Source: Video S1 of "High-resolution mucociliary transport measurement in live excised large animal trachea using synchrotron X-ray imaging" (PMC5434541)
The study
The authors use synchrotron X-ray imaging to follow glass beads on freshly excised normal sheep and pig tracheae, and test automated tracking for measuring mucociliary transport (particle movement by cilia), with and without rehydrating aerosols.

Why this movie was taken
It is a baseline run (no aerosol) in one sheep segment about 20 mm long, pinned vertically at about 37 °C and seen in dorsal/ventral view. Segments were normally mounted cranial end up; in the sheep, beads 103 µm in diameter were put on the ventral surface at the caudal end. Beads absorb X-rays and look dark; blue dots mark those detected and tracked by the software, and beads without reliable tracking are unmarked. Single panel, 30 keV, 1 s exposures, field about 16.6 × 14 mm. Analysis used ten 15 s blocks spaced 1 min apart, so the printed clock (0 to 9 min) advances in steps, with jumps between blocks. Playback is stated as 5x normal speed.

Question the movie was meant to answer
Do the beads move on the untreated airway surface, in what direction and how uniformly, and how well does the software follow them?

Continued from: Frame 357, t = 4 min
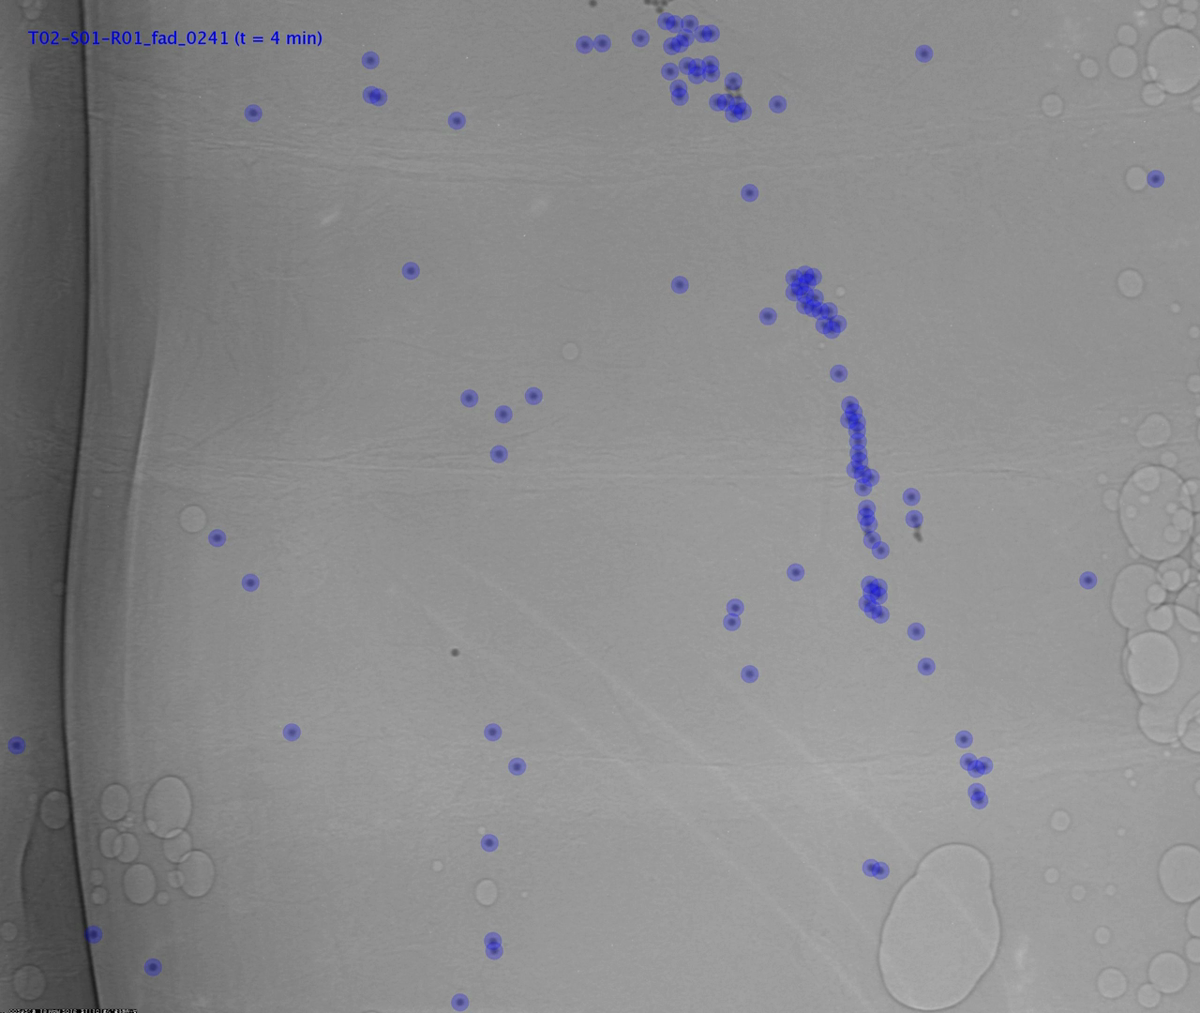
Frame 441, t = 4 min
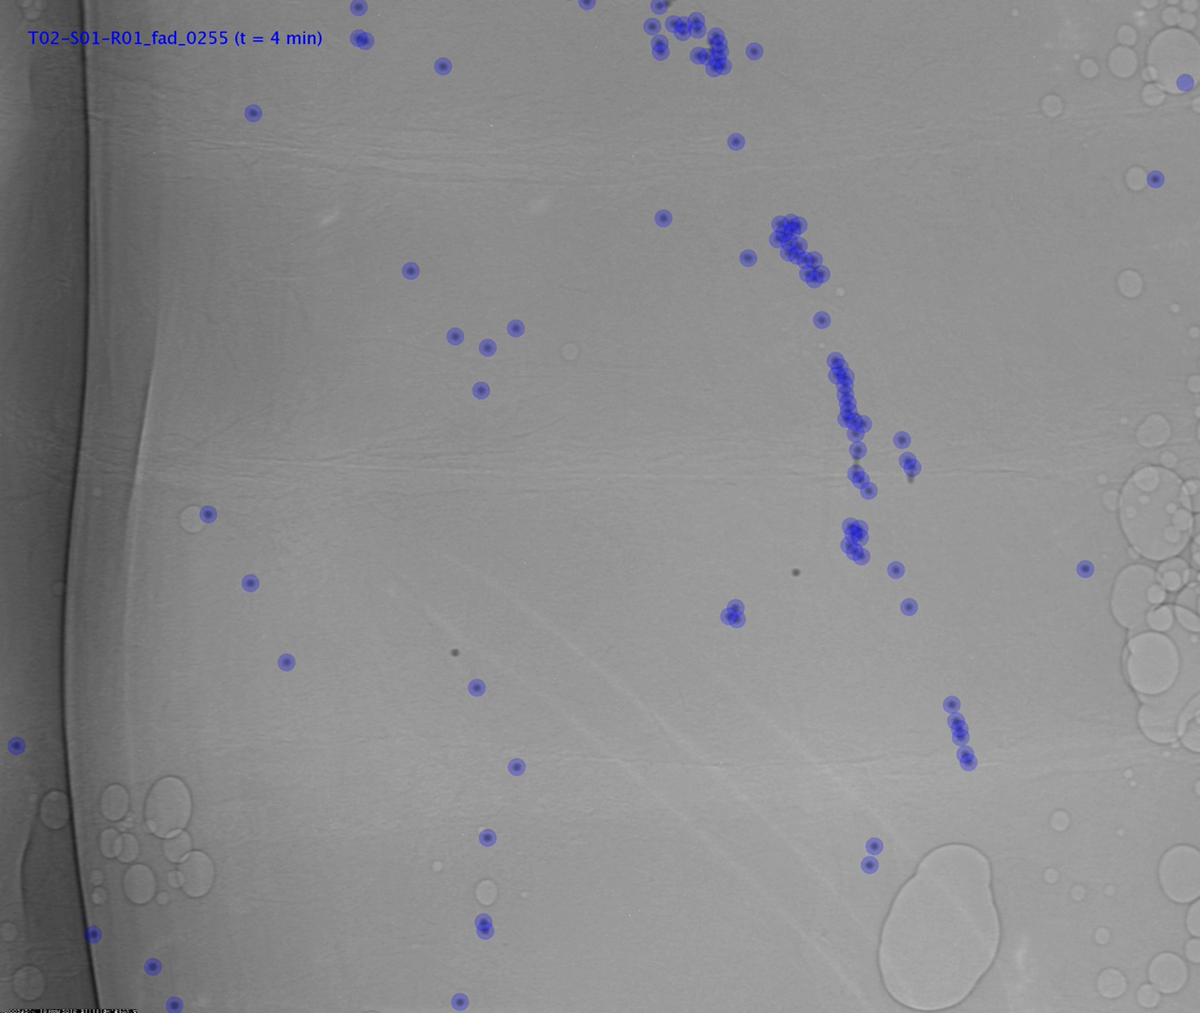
The lining still moves the main train together, but coupling is uneven again at its caudal end. If frame numbers count seconds, 14 passed. The leading cluster advances about 0.75 mm (3.3 mm/min) and flanking singles reach about 0.95 mm (4 mm/min). The long chain's head covers 0.65 mm and its tail about 0.85, so it compacts, with the clump behind keeping up. The last small group, cranial to the large bubble, lags at 2.2 mm/min and reshapes from a loose cluster into a column, as shear along the flow would produce.

Beside the bubble, the bead I thought might be captured swings round its fixed neighbour and starts to pull away cranially. Any bond was therefore weak and temporary, perhaps a mucus strand that stretched. In mid-field another bead runs up against a nearly stationary pair and nudges its rear member; capture or passing is open.

Tracking drops one fixed bead, and a mark on a cranial bubble, with no dark bead beneath it, is probably false.

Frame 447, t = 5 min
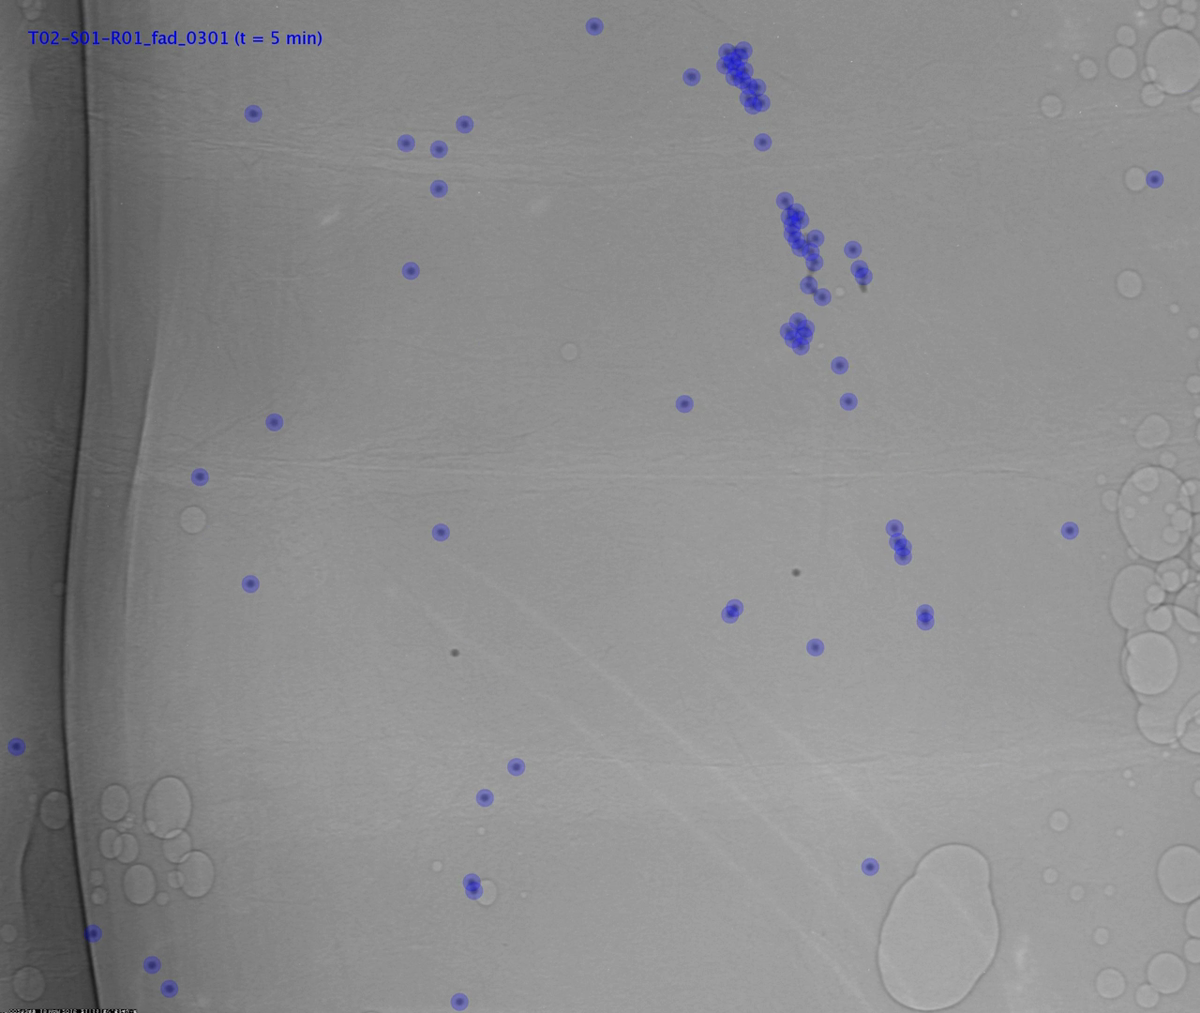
The lining keeps clearing the segment with little resupply: the remaining cranial clumps have left, no new bead is evident caudally, and a growing share of those left are fixed or creeping, so the poorly coupled beads are what remains.

If frame numbers count seconds, 46 s passed. The leading cluster advanced about 2.5 mm (3.3 mm/min). The chain behind compacted from roughly 1.9 to 1.4 mm as its tail outran its head, and the clump following covered nearly 3 mm and closed on it. The last small group split: four beads moved about 2.6 mm, the rear pair 2.0 mm, so mucus linking them probably stretched or parted.

Both open encounters ended without lasting capture. The bead beside the bubble probably moved on about 2.9 mm, leaving its fixed neighbour, and the mid-field trio is again a stationary pair with one bead gone, probably about 3 mm ahead.

Four lateral singles kept formation at about 3.7 mm/min, whereas others nearer the caudal end crept only 0.5 mm. Tracking dropped the false bubble mark but still misses two fixed beads.

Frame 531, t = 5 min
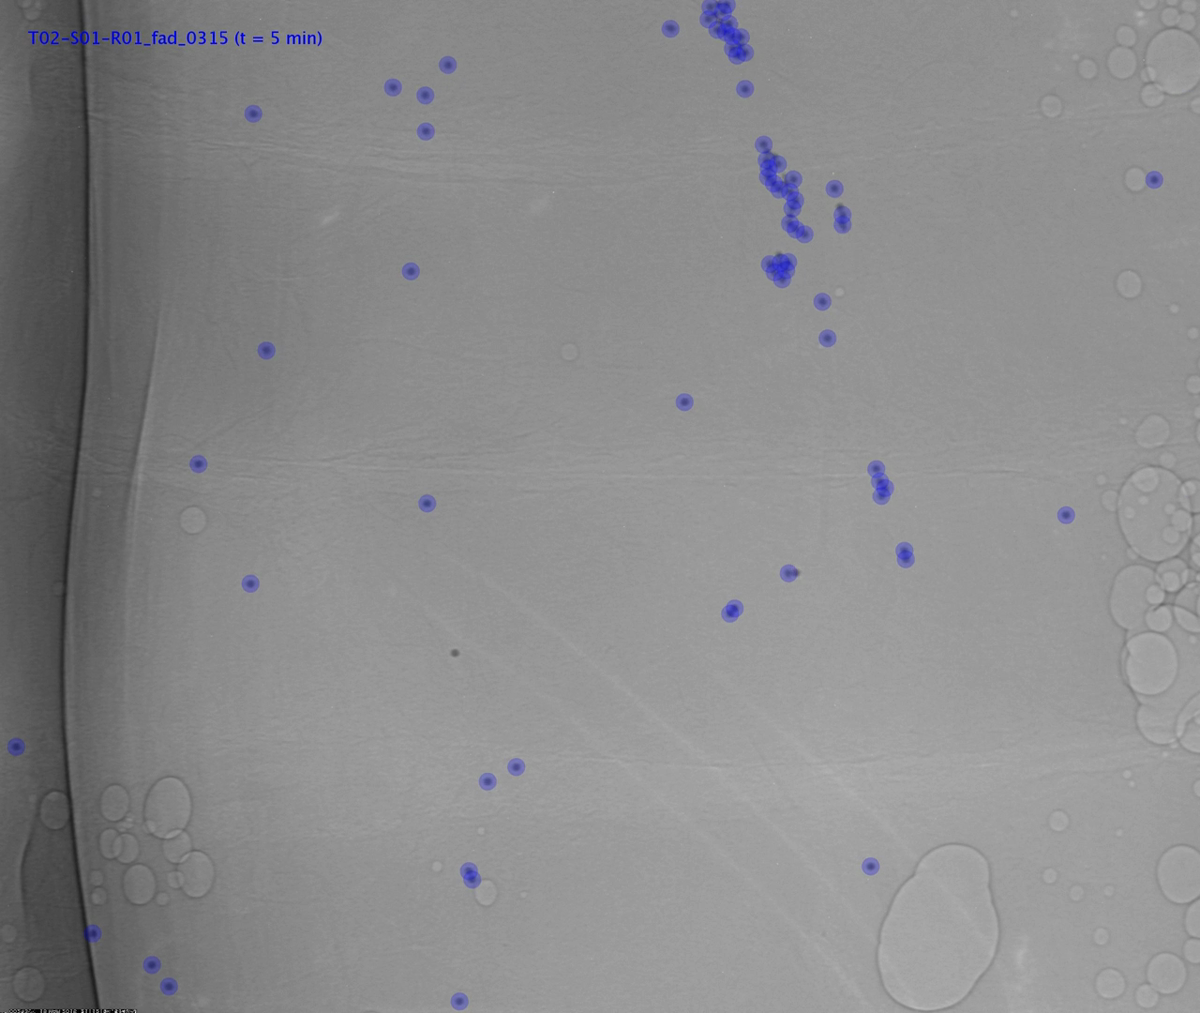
The lining still drives the bead train cranially, and speed now falls by about a quarter from rear to front, so the train closes up. If frame numbers count seconds, 14 passed. The leading cluster covers about 0.7 mm (3 mm/min), the chain behind about 0.88 (3.8) and the next clump 0.95 (4.1). A single flanking the front also manages only about 3.1, which suggests weaker drive or more viscous mucus near the cranial exit rather than clump load. The small group that split no longer pulls apart: its rear pair now moves as fast as the front beads or slightly faster.

Poor coupling stays local. In mid-field, a single moving at 4.6 mm/min reaches a fixed bead without slowing on approach; passing or capture is open. Toward the tissue edge, one bead makes 1.9 mm/min and another 4.3, while others there creep below 1 or stay fixed.

No new bead appears caudally. Tracking flickers on two fixed beads, one of them the bead just reached.

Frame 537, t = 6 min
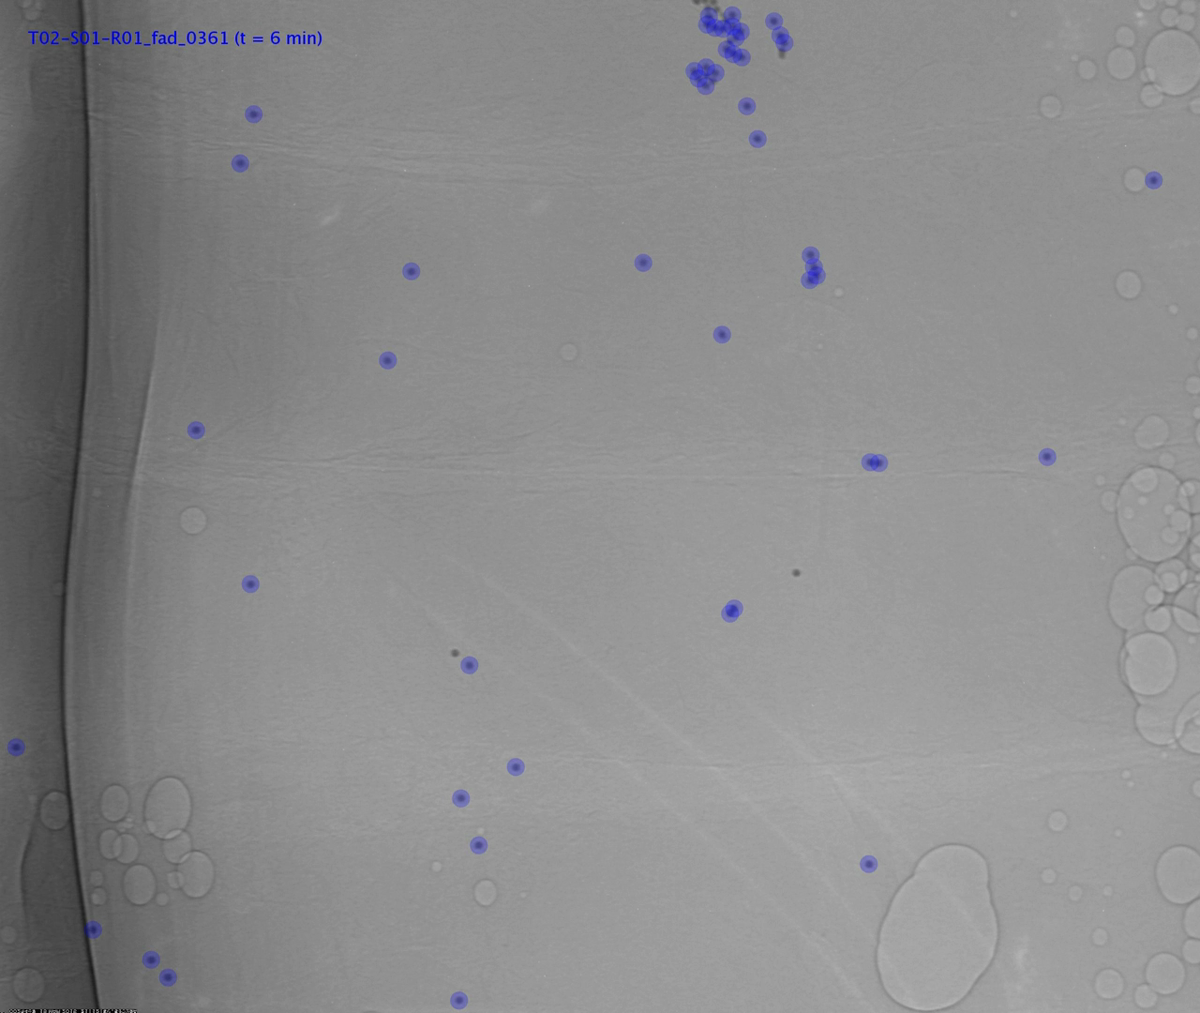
The lining continues to empty the segment cranially: the leading cluster and the lateral formation of singles have left, and no new bead appears caudally. If frame numbers count seconds, 46 s passed. The chain's tail covered about 2.6 mm (3.4 mm/min) and the clump behind about 2.8 mm, so they keep closing up at the exit, consistent with slightly weaker transport there.

The small group corrects my view that it had stopped separating. Its four front beads advanced about 3.1 mm, but the rear pair only 1.3 mm while turning from lengthwise to crosswise. Probably the mucus link parted and uneven drag rotated the pair.

The mid-field single passed the fixed bead and, if matched correctly, ran on about 3.4 mm (4.5 mm/min), again without capture. Toward the caudal end, a slow pair has probably come apart, its members moving about 1.0 and 0.5 mm, while other beads stay fixed, so poor coupling there persists. Tracking still misses two fixed beads, including the one just passed.

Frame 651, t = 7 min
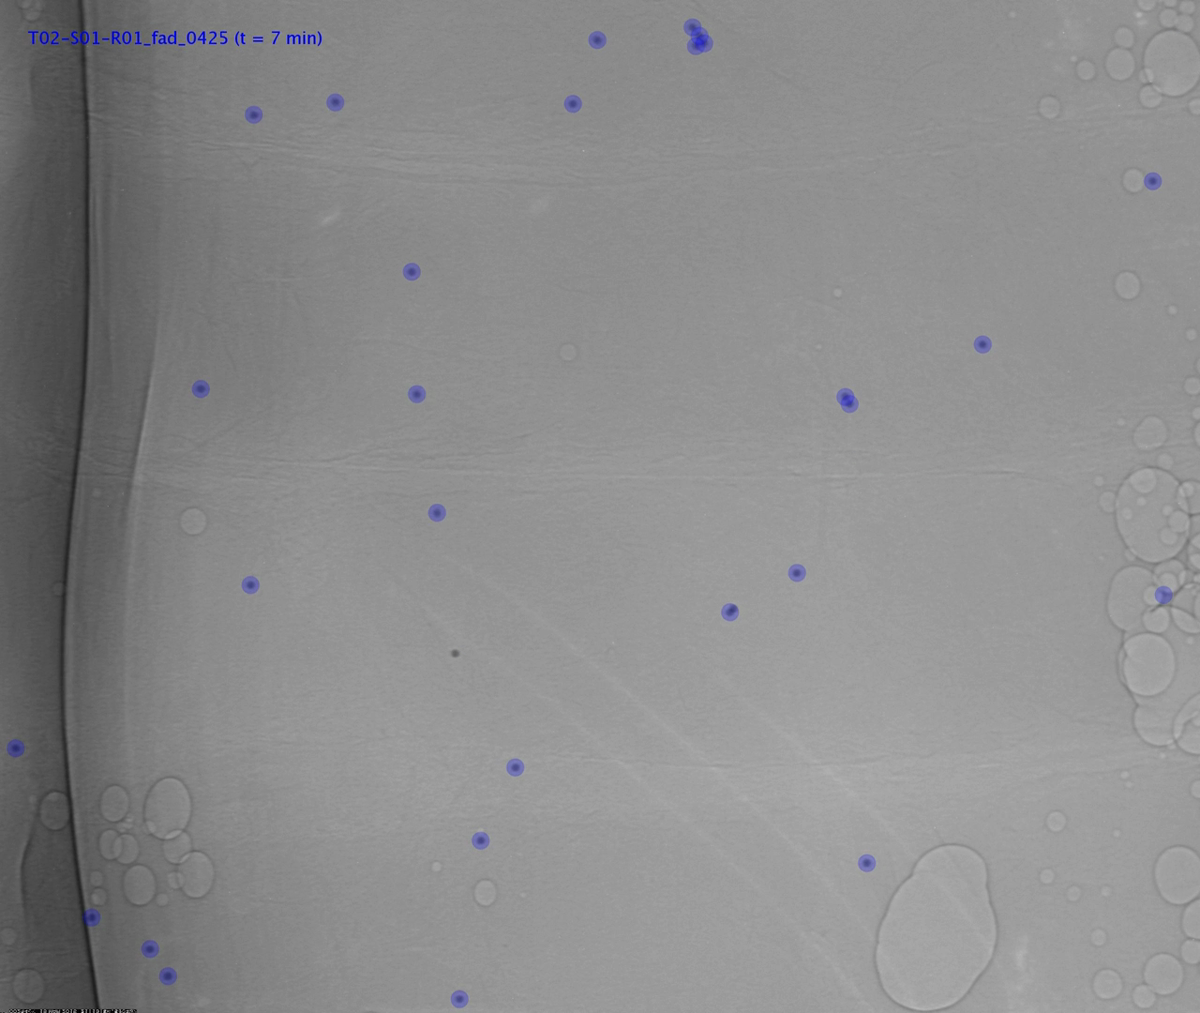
The lining has now carried off its last large clump, and the few beads left show that mucus coupling can switch on or fail along a single path. If frame numbers count seconds, 64 passed. Toward the caudal end, one member of the slow pair picked up from about 2.3 to 4.3 mm/min, while its former partner stayed almost fixed; probably a mucus tether gave way or the bead entered better-coupled mucus. The reverse probably happened near the cranial end: if matched correctly, a single moving at 4 mm/min has stopped, while the one behind it kept going.

The four-bead group advanced about 3.5 mm (3.3 mm/min) intact. The pair it shed managed under 1 mm, had almost stalled by the end, and turned back toward lengthwise, so uneven drag still rotates it.

No new bead arrives caudally. Tracking regains one fixed bead, misses another and the second of a fixed pair, and adds a probable false mark among the bubbles.

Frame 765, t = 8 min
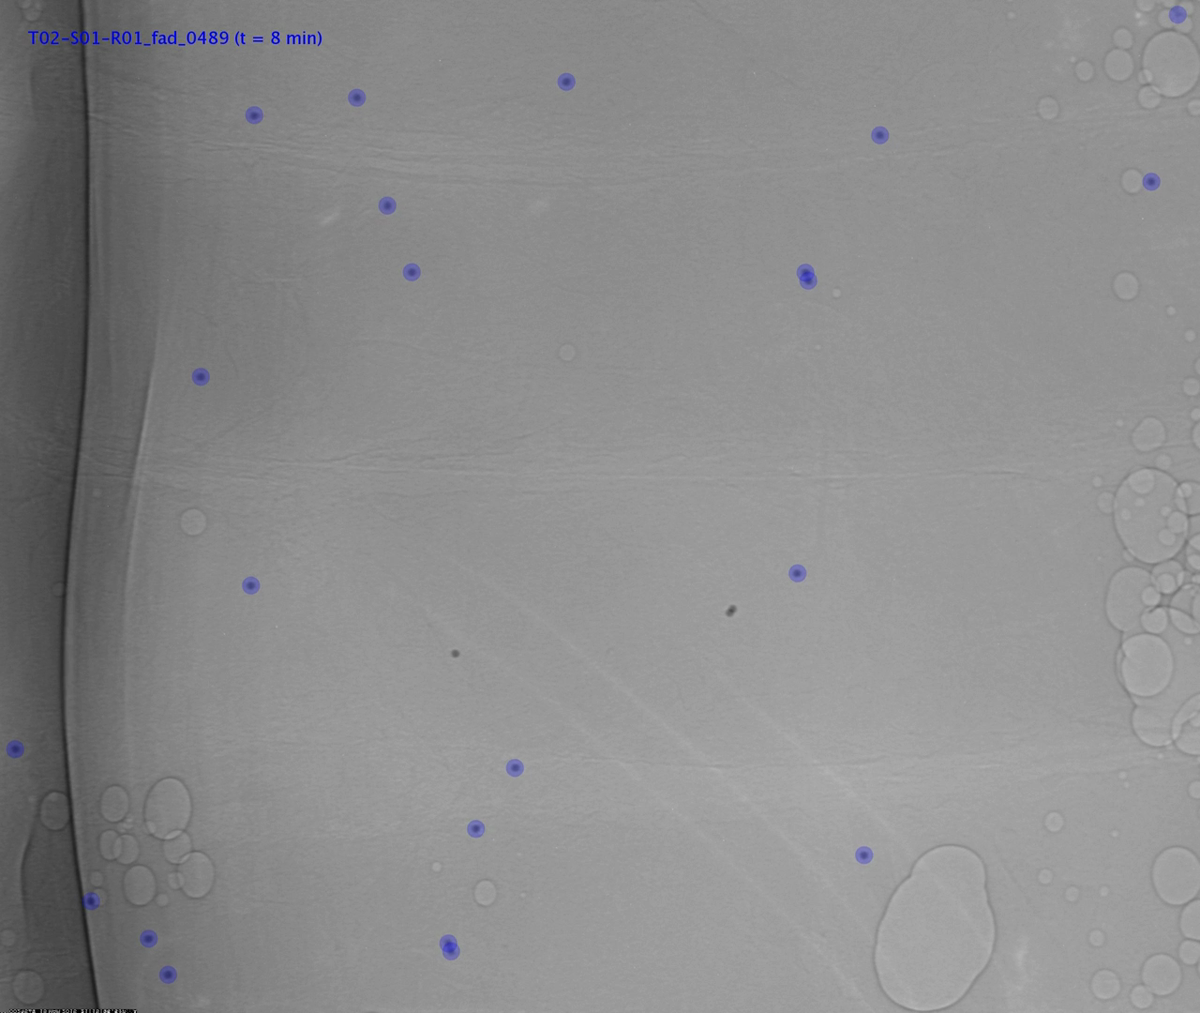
The lining still carries coupled beads at the usual pace, and it has probably set a stalled bead moving near the caudal end. That bead was motionless at first; after the recording gap a close pair lies just ahead of its spot, advancing about 0.43 mm in 7 s (3.7 mm/min, if frame numbers count seconds). Probably a newly arrived bead, perhaps with fresher mucus, joined and freed it, although two new arrivals replacing it would look the same. Either way, delivery has not ended.

Over 64 s, two mid-field singles covered about 4.2 mm each (4 mm/min), passing a fixed bead uncaptured, so many minutes without aerosol have not obviously slowed the conveyor here. The shed pair shows intermittent coupling: near 0.7 mm/min, then averaging about 2 across the gap, then under 1 again, now nearly lengthwise.

The four-bead group has left. The single that had stopped near the cranial exit crept only 0.3 mm, while many other stragglers stayed fixed. Tracking loses a fixed pair and marks a probable false spot among the bubbles.

